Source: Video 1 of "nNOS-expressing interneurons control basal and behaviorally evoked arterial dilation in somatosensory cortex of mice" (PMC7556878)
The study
The authors use two-photon microscopy in awake, head-fixed mice on a spherical treadmill to measure the diameter of arterioles in the somatosensory cortex, and test which cells set the resting diameter and its changes during behaviour.

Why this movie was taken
It is an example of the basic recording, pairing the animal's behaviour with one surface (pial) arteriole seen through a polished and reinforced thinned-skull window. Left: behavioural camera view of the mouse on the treadmill. Right: two-photon image of surface vessels; green is FITC-dextran injected into the blood, so it fills the vessel interior. Overlaid labels, present in the last frame, include a white arrow marking where diameter was measured and a green trace of diameter against time, with a 10 µm vertical bar that applies to the trace. No drug or virus is mentioned for this movie; the exact strain is not stated. Vessel movies were acquired at nominally 8 frames per second; playback speed is not stated, and the two frames seen show no clock or image scale bar.

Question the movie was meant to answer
How does the diameter of a surface arteriole relate over time to whether the mouse is still or moving?

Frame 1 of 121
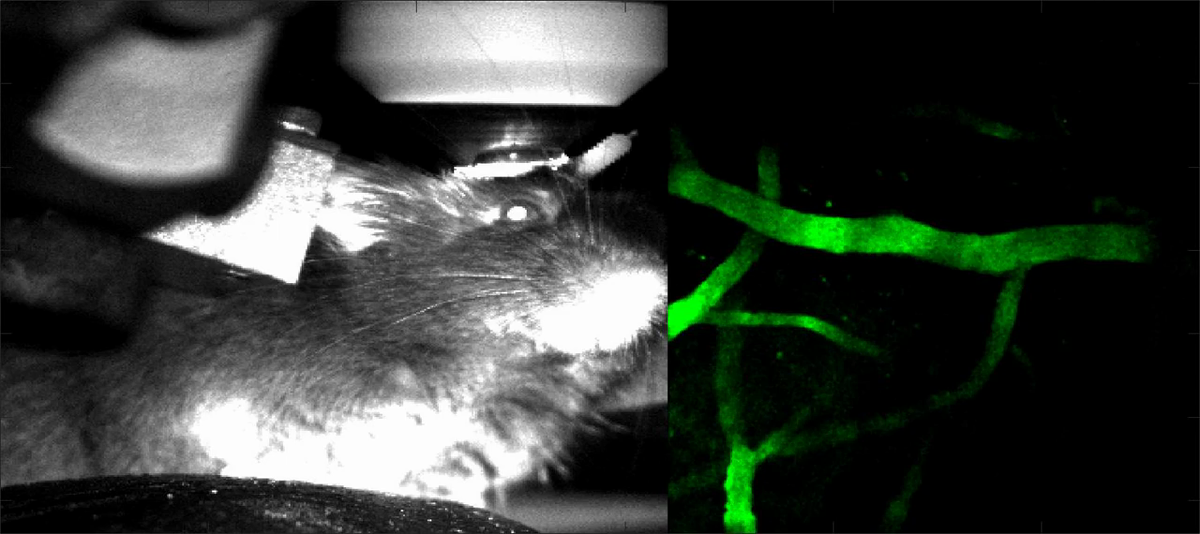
Pial arterioles lie on the cortical surface and feed the penetrating arterioles that supply the neurons below. Smooth muscle wraps their walls and holds them partly constricted, so the lumen can widen or narrow from rest. Resistance depends steeply on radius, so small diameter changes shift flow substantially. In other work, running raises somatosensory activity and dilates these arterioles within a second or two, as neurons, perhaps with astrocytes, release signals such as nitric oxide and potassium that relax the muscle. Noradrenaline and systemic changes during arousal can also alter tone. The experiment asks how diameter follows stillness and movement in an awake mouse, without anaesthesia distorting either.

The mouse is probably resting: its forelimbs are gathered beneath the chest and its long whiskers lie back along the cheek, though one frame cannot show that it is still. FITC-dextran fills the plasma, outlining a wide surface vessel with a side branch, and narrower vessels nearby. The smooth muscle is unlabelled, so its tone can be read only from lumen width, and the dye alone does not separate arterioles from venules. The wide vessel is a plausible candidate for measurement, and this frame gives its starting calibre, probably its resting tone.

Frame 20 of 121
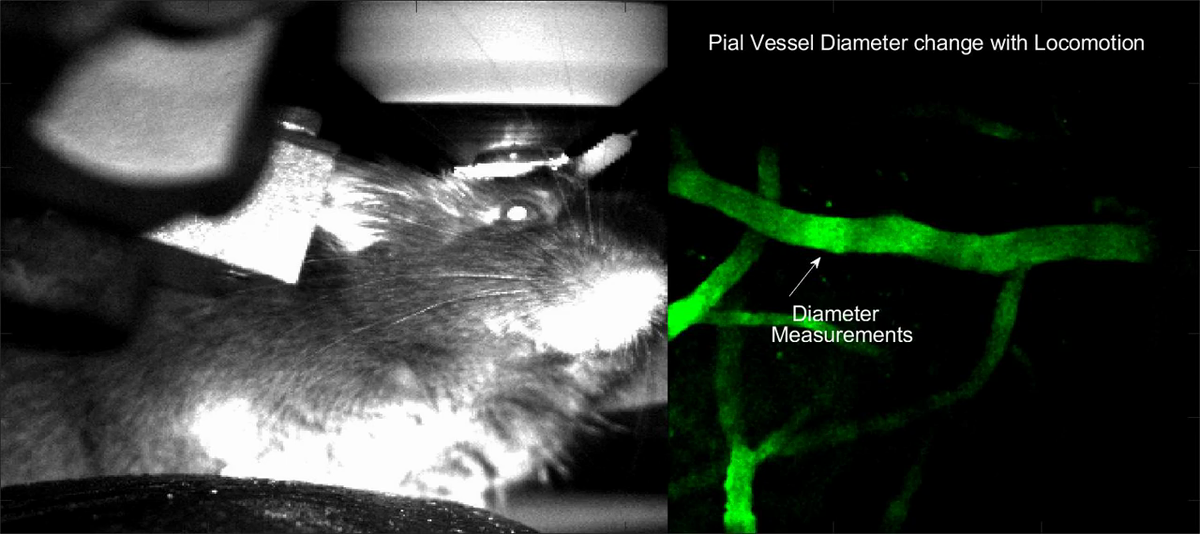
The wide vessel is now confirmed as the measured arteriole: the arrow marks a stretch of its trunk upstream or downstream of the side branch, as flow direction cannot be read here. The arteriole keeps the same lumen width, and the mouse holds the same posture, down to its whiskers and forelimbs. Even the fine grain of the FITC-dextran signal looks unchanged, although flowing blood and detector noise should alter it between scans, so this is probably one image held while labels are added. The unchanged width therefore cannot show that smooth muscle tone is steady, nor the matching posture that the animal is resting.

What this stretch provides is a reference calibre at a fixed site. Following one site matters because the lumen varies along the trunk, so comparing different places could mimic dilation. Any later change in smooth muscle tone should show as movement of the lumen edges here.

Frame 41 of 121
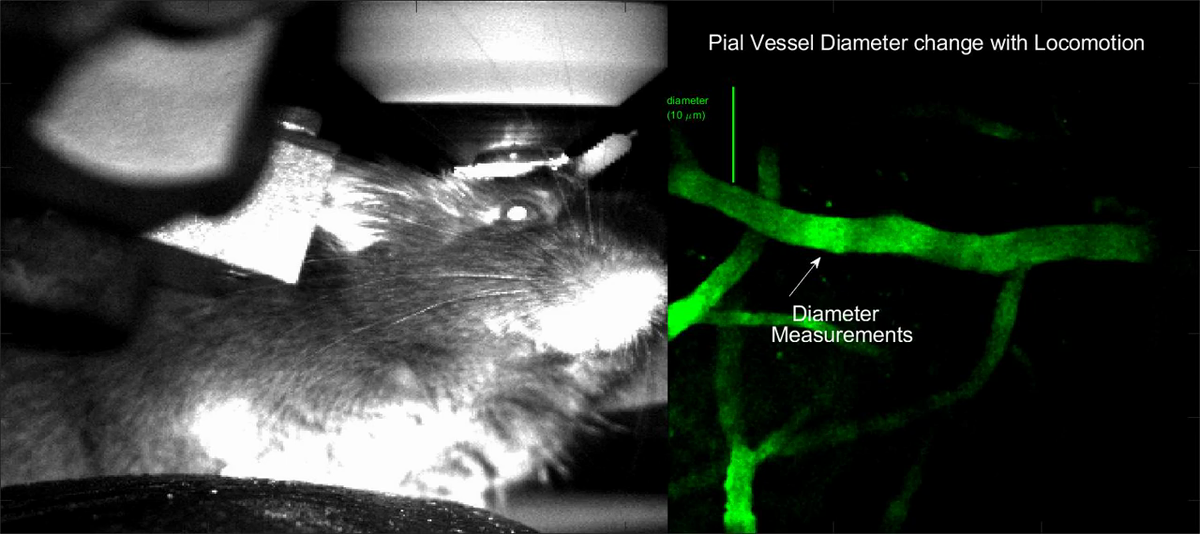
The arteriole and the mouse show no new behaviour here: the lumen edges, the FITC-dextran grain, the whiskers and the forelimbs all match the previous frame. This strengthens the reading that one image is being held, so neither steady smooth muscle tone nor true rest has been demonstrated yet.

The one addition is a 10 µm bar, which scales the coming diameter trace rather than the vessels in the image. It suggests that the expected changes in the lumen are on the order of micrometres. In other work on awake mice, pial arterioles commonly widen by roughly 10 to 30% during running. If resistance followed the inverse fourth power of radius, a 20% widening would roughly halve the resistance of this segment, so even a modest relaxation of smooth muscle here could matter for the cortex it supplies.

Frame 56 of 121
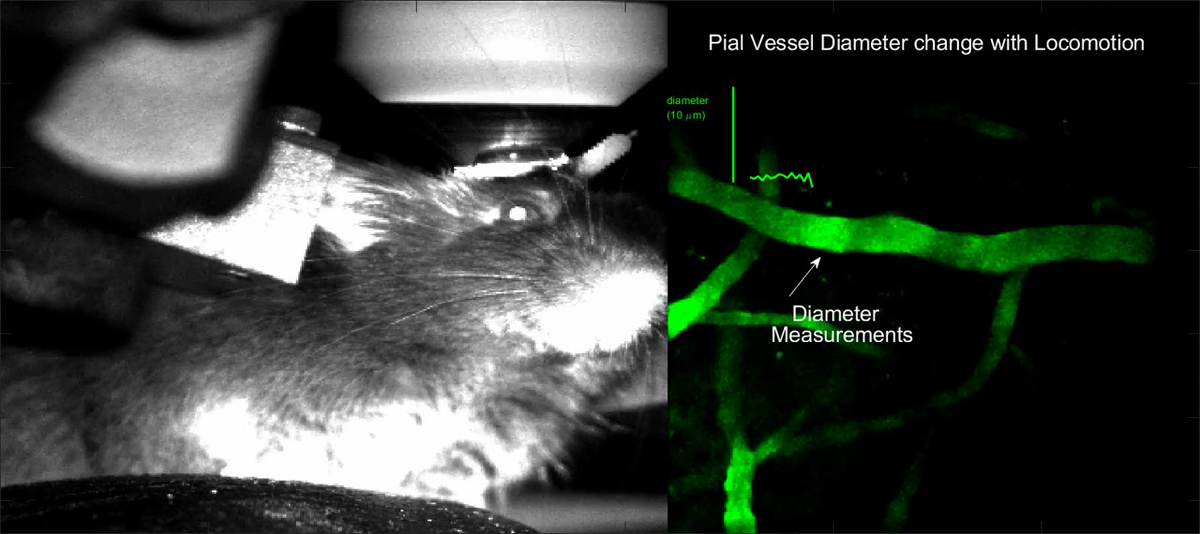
The arteriole is now holding a nearly constant resting diameter while the mouse stays still, so its smooth muscle is probably keeping a steady partial contraction. The recording is running: the FITC-dextran grain changes between scans and the diameter trace has begun. Its first stretch wavers by only about half a micrometre around a flat level. The forelimbs stay tucked and the specks on the treadmill keep their place, which gives the first real evidence of rest. This supports the earlier suspicion that the opening was a held image.

The last point drops by roughly 1 µm, but the lumen edges show no clear narrowing. A constriction that abrupt would be fast for smooth muscle, so edge-detection noise or slight brain movement is more likely. The small wavering could also include heartbeat pulsation, which 8 frames per second samples poorly. If each scan adds one point, this baseline lasts about two seconds, too short to reveal slow vasomotion near 0.1 Hz.

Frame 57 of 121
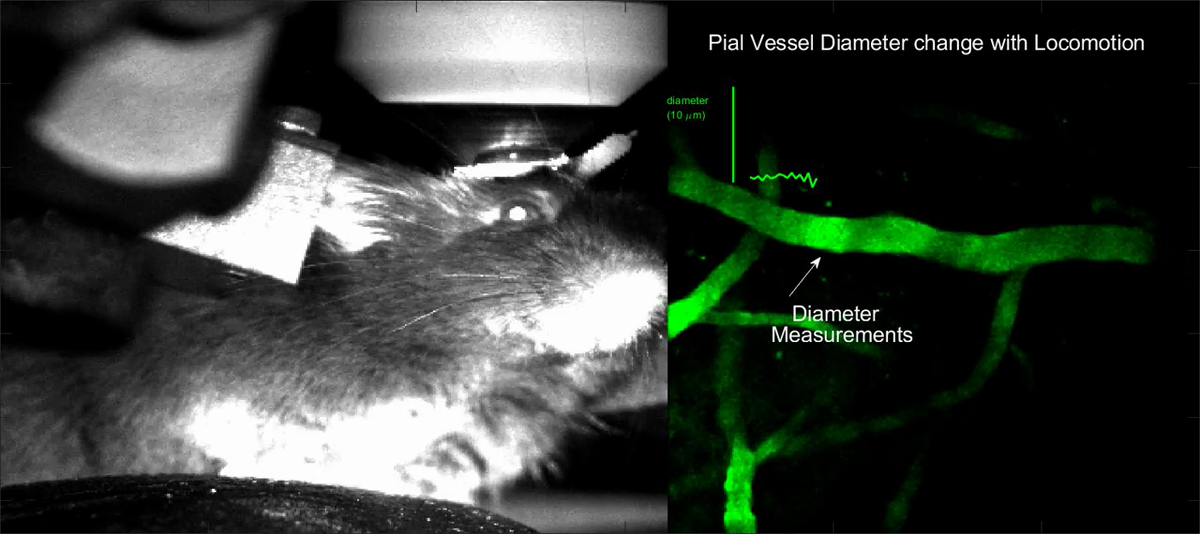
The arteriole is still at its resting calibre: the trace rebounds from the roughly 1 µm dip to near its earlier level, while the lumen edges look unchanged. Recovery within about one sample is too quick for smooth muscle to contract and relax, which supports the earlier reading of the dip as measurement jitter or slight brain motion.

The mouse is less still than before. Its lower whisker tilts slightly, the chest fur shifts, and the forelimb tucked beneath the chest changes outline, while the treadmill shows no clear rotation. Breathing, a small whisker movement or a postural adjustment could explain this. It could also be preparation to walk, but one step between frames cannot establish that.

Even if these movements have begun to engage sensory or arousal pathways, no dilation would be expected yet. In other work, smooth muscle relaxation lags neural activity by several hundred milliseconds or more, so this arteriole still reports its resting tone.

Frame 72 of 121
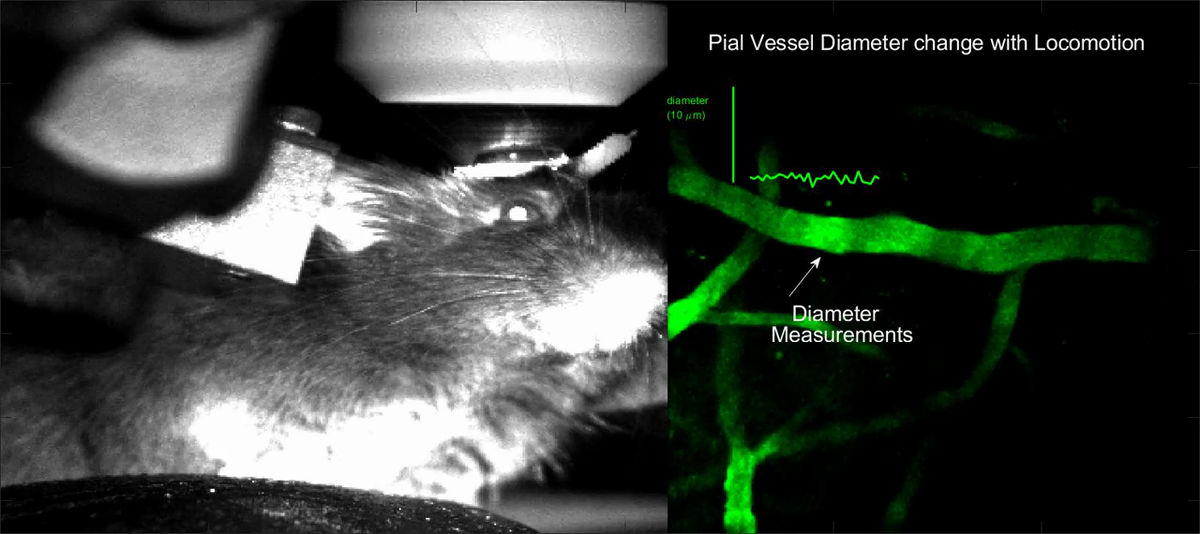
The mouse has settled back into quiet rest, and the arteriole stays at its resting calibre. The small movement seen a moment ago is over within about two samples: the limbs, chest and treadmill then hold their positions, and the whiskers lie along the cheek almost unchanged. It was therefore a twitch or postural adjustment, not the start of walking.

The twitch still left a trace of arousal. The bright disc in the eye, most likely the pupil, grows by about half within four samples and shrinks back by the end of the interval. In other work in awake mice, pupil size rises and falls with widespread cortical blood signals (PMC4922613).

The diameter trace wanders by about half a micrometre either way and returns to the same level, and the lumen stays within about 2 to 4% of rest. These quick reversals are more likely edge-detection noise or undersampled heartbeat than changing smooth muscle tone. The arteriole thus barely responds to a brief twitch and passing arousal, much as very short whisking bouts dilate arterioles by under 1% on average in other work (PMC7758068). The vasodilator drive was probably too brief to relax the muscle noticeably.

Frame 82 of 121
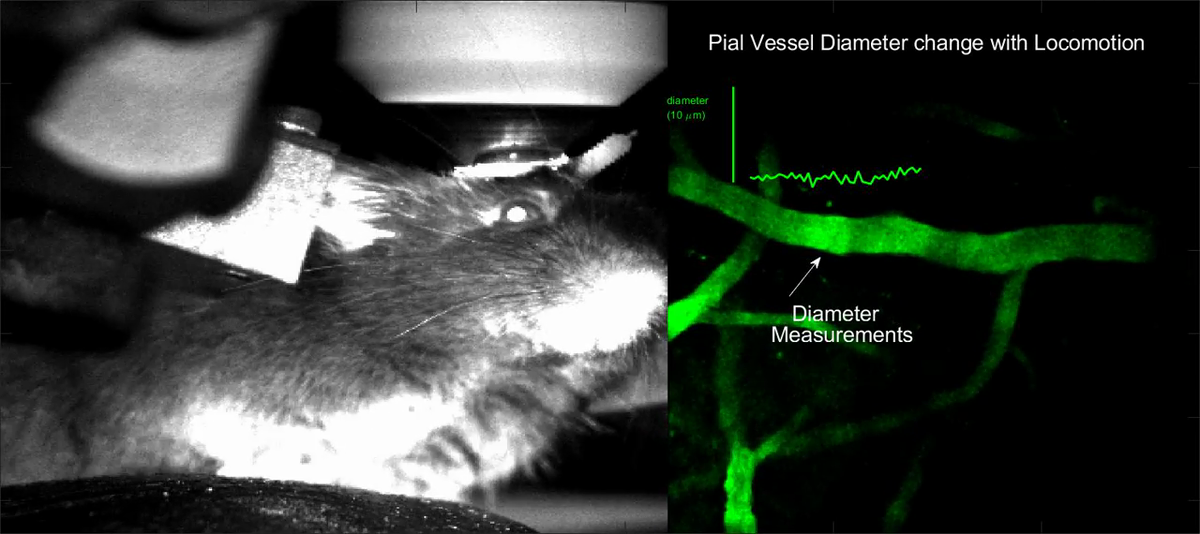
The arteriole is probably beginning to widen before the mouse moves. The diameter trace stops returning to its flat level and creeps up over the second half of the interval, ending a little under 1 µm above baseline. That is close to the earlier jitter, but the rise persists, and the lumen at and just beside the measured site widens with it by about 5%. The rest of the trunk changes less, so any relaxation of smooth muscle is still small and local.

The mouse is still for most of this climb, apart from a slight whisker shift at the start, and its pupil does not enlarge. Only in the last two samples do the whiskers drop, the chest and forelimb shift and the treadmill edge slightly rearward, as the pupil begins to grow. This movement comes too late to have started the creep. The earlier twitch is a weak candidate, because more than two seconds passed, if each frame is one scan, with no rise in between. Slow spontaneous vasomotion, or neural activity that builds before a mouse starts to move, fits better, but neither is recorded here.

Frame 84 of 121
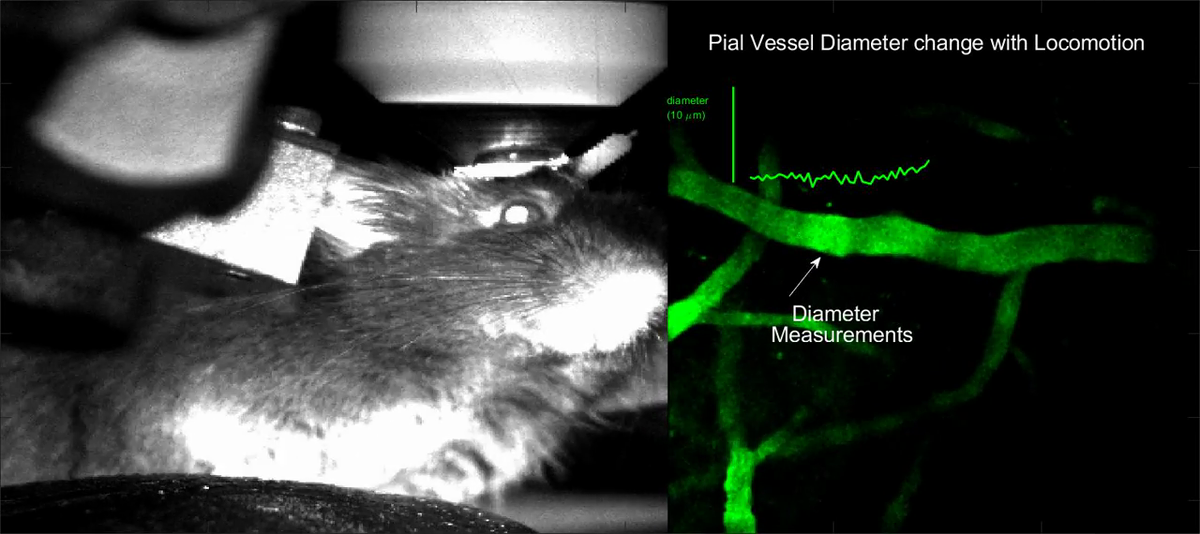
The arteriole is now clearly dilating at the measured site: its diameter steps up over two more samples to a little under 2 µm above rest, past the earlier swings, and the lumen beneath the arrow is about 13% wider than at rest. More distant parts of the trunk have widened by only about 1 to 5%, so smooth muscle relaxation is uneven along the vessel so far.

The mouse is beginning to walk. Its whiskers rise and fan out, then lie back along the cheek, the chest and forelimb shift, and the treadmill surface creeps rearward beneath the body, faster in the second sample. The pupil, the bright disc in the eye, grows to about one and a half times its resting area, so arousal is rising with the movement.

If each frame is one scan, the first movement came only about three samples, or 0.4 seconds, ago. That is early but not impossible for neural vasodilator signals, and activity that builds before movement, or the arousal signal itself, could also contribute. Continued movement should add to the drive in the next second or so.

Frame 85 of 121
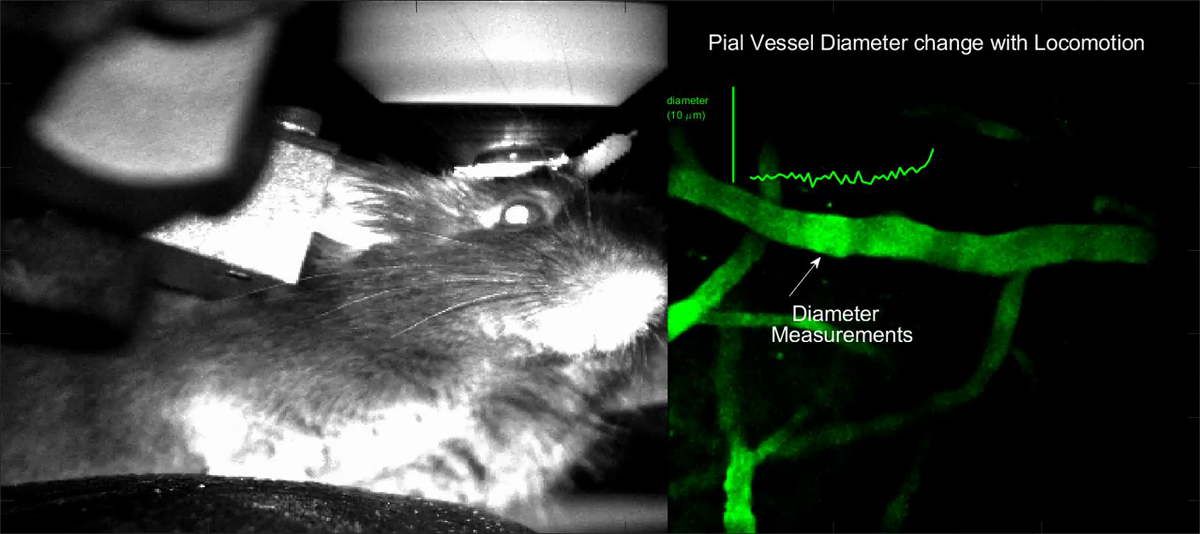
The arteriole's dilation is accelerating: its diameter rises about another 1 µm in a single sample, to nearly 3 µm above rest. The lumen supports this, being about 17% wider than at rest beneath the arrow and now also 5 to 14% wider along the rest of the trunk. Widening that appears along the whole vessel, while its position hardly moves, is best explained by relaxing smooth muscle rather than by brain motion, although part of so steep a single step may still be jitter.

The mouse is still moving. Its whiskers spread from the cheek into separate curved paths, the chest and tucked forelimb change outline, and the treadmill surface creeps rearward again, consistent with whisking and the first part of a step. The pupil is also still enlarging. This newest movement is too recent to account for the steepening through neural vasodilator signals. The half-second of movement and rising arousal before it, perhaps with activity that preceded the movement, is the likelier driver.

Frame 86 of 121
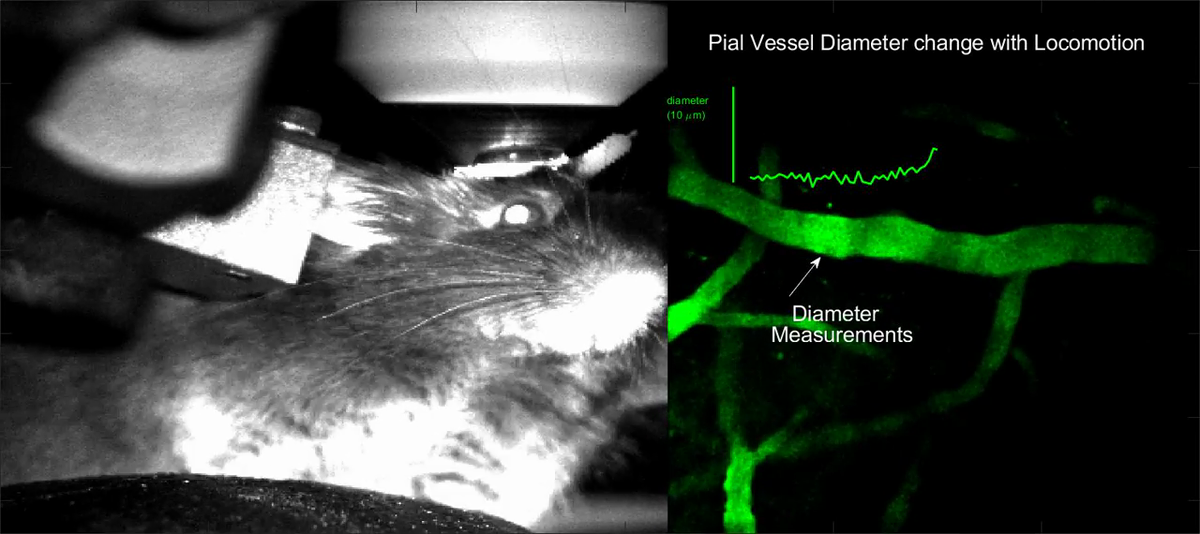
The arteriole keeps its widened calibre: after the steep step, its diameter stays about 3 µm above rest instead of falling back. The lumen beneath the arrow holds at about 18% wider than rest, while the trunk further along, on either side of the side-branch junction, continues to widen. The dilation is therefore spreading or catching up along the vessel, which favours smooth muscle relaxation over a one-scan error at a single site.

The mouse is now walking. The treadmill surface moves rearward beneath the body several times further than in the previous sample, the chest fur and tucked forelimb change shape, and more whiskers stand apart along the cheek. The pupil keeps enlarging.

Much of the local dilation was therefore already present when the ball began to turn quickly, so it did not wait for full stepping. If each frame is one scan, this interval is too short for the newest movement to affect the muscle, and vasodilator signals from the onset of movement and arousal may still be building.

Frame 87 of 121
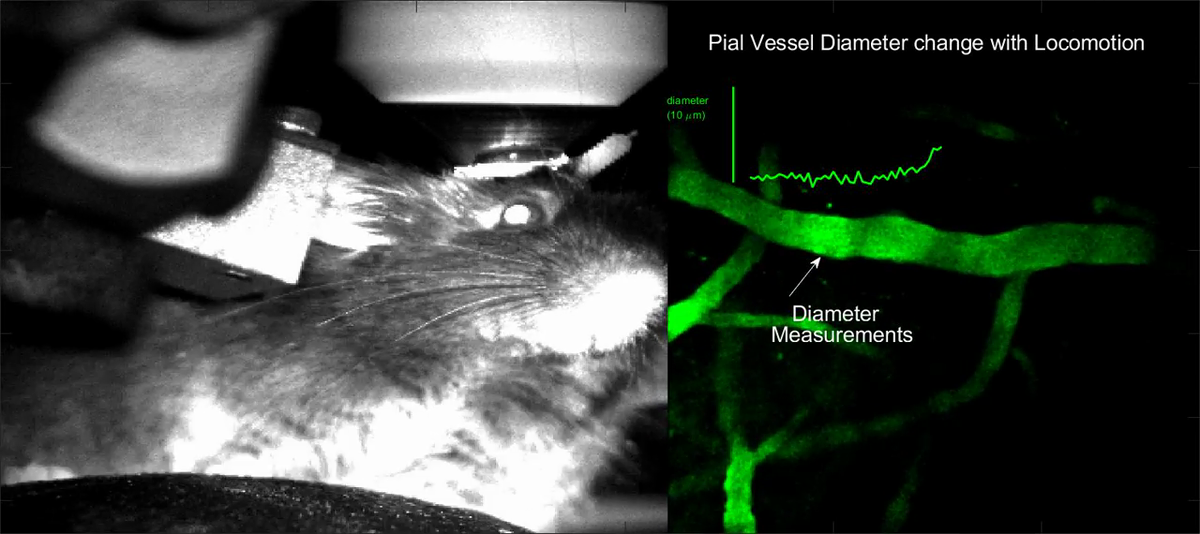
The arteriole stays dilated: its diameter has held slightly above 3 µm over rest for a second sample after the steep step. The lumen beneath the arrow is about 19% wider than at rest, and most of the trunk beyond it keeps widening, several stretches now matching or exceeding that. Because separate stretches of the vessel agree, relaxed smooth muscle is a much better explanation than brain motion. At the measured site this is still only a quarter of a second of near-level readings, if each frame is one scan, so it could be a pause in a continuing rise.

The mouse keeps walking while its whiskers nearly pause. The cheek whiskers hold almost the same curves, but the chest fur and the tucked forelimb change shape and the treadmill surface moves rearward by about as much as in the last sample. The pupil is close to twice its resting area. Continued limb movement and raised arousal probably keep vasodilator pathways active, which could sustain or enlarge the dilation over the next second.

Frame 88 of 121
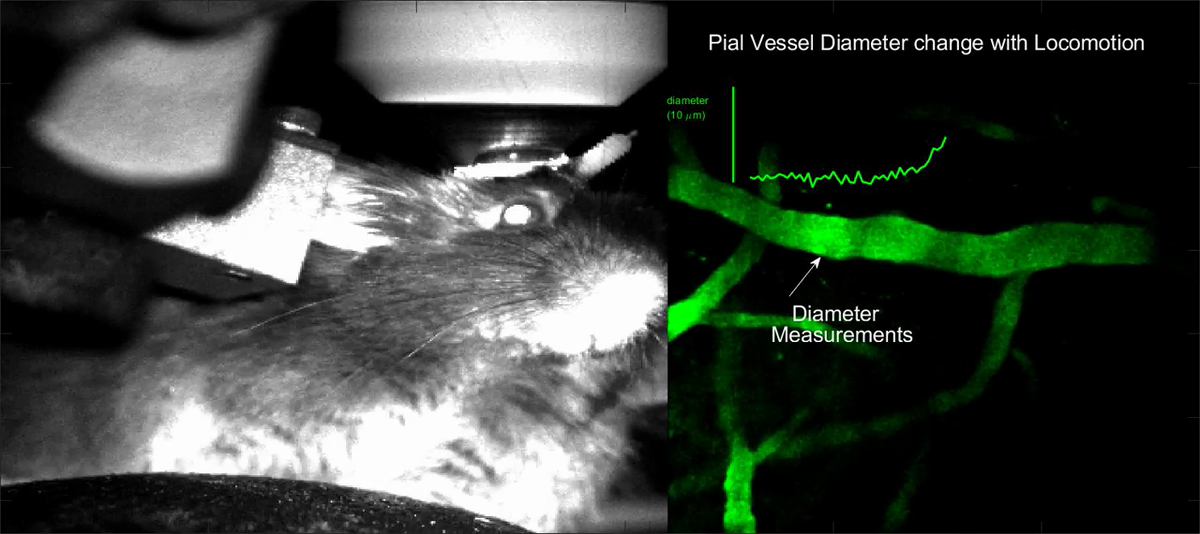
The arteriole resumes dilating: its diameter climbs a little under 1 µm, to roughly 4 µm above rest, so the brief hold was a pause in the rise rather than a plateau. The smooth muscle is still relaxing along most of the vessel: the lumen is about 20% wider than at rest beneath the arrow and more than 25% wider in parts of the trunk further along. The step in the trace is steep for one sample, so some jitter may be added, but the widening itself is visible in the vessel.

The mouse is walking, and the treadmill surface moves rearward faster than at any earlier point. A pale patch where the body meets the ball toward the rear, possibly a hind paw, is no longer visible, while the flank and chest fur change shape. The whiskers also change, with fewer standing out along the cheek, so whisking has resumed after the near-pause. The pupil has about doubled in area.

Movement, arousal and dilation now overlap. The newest step is too recent to have caused this rise through neural signals; vasodilator signals from the movement or arousal of the preceding second or so are likelier.

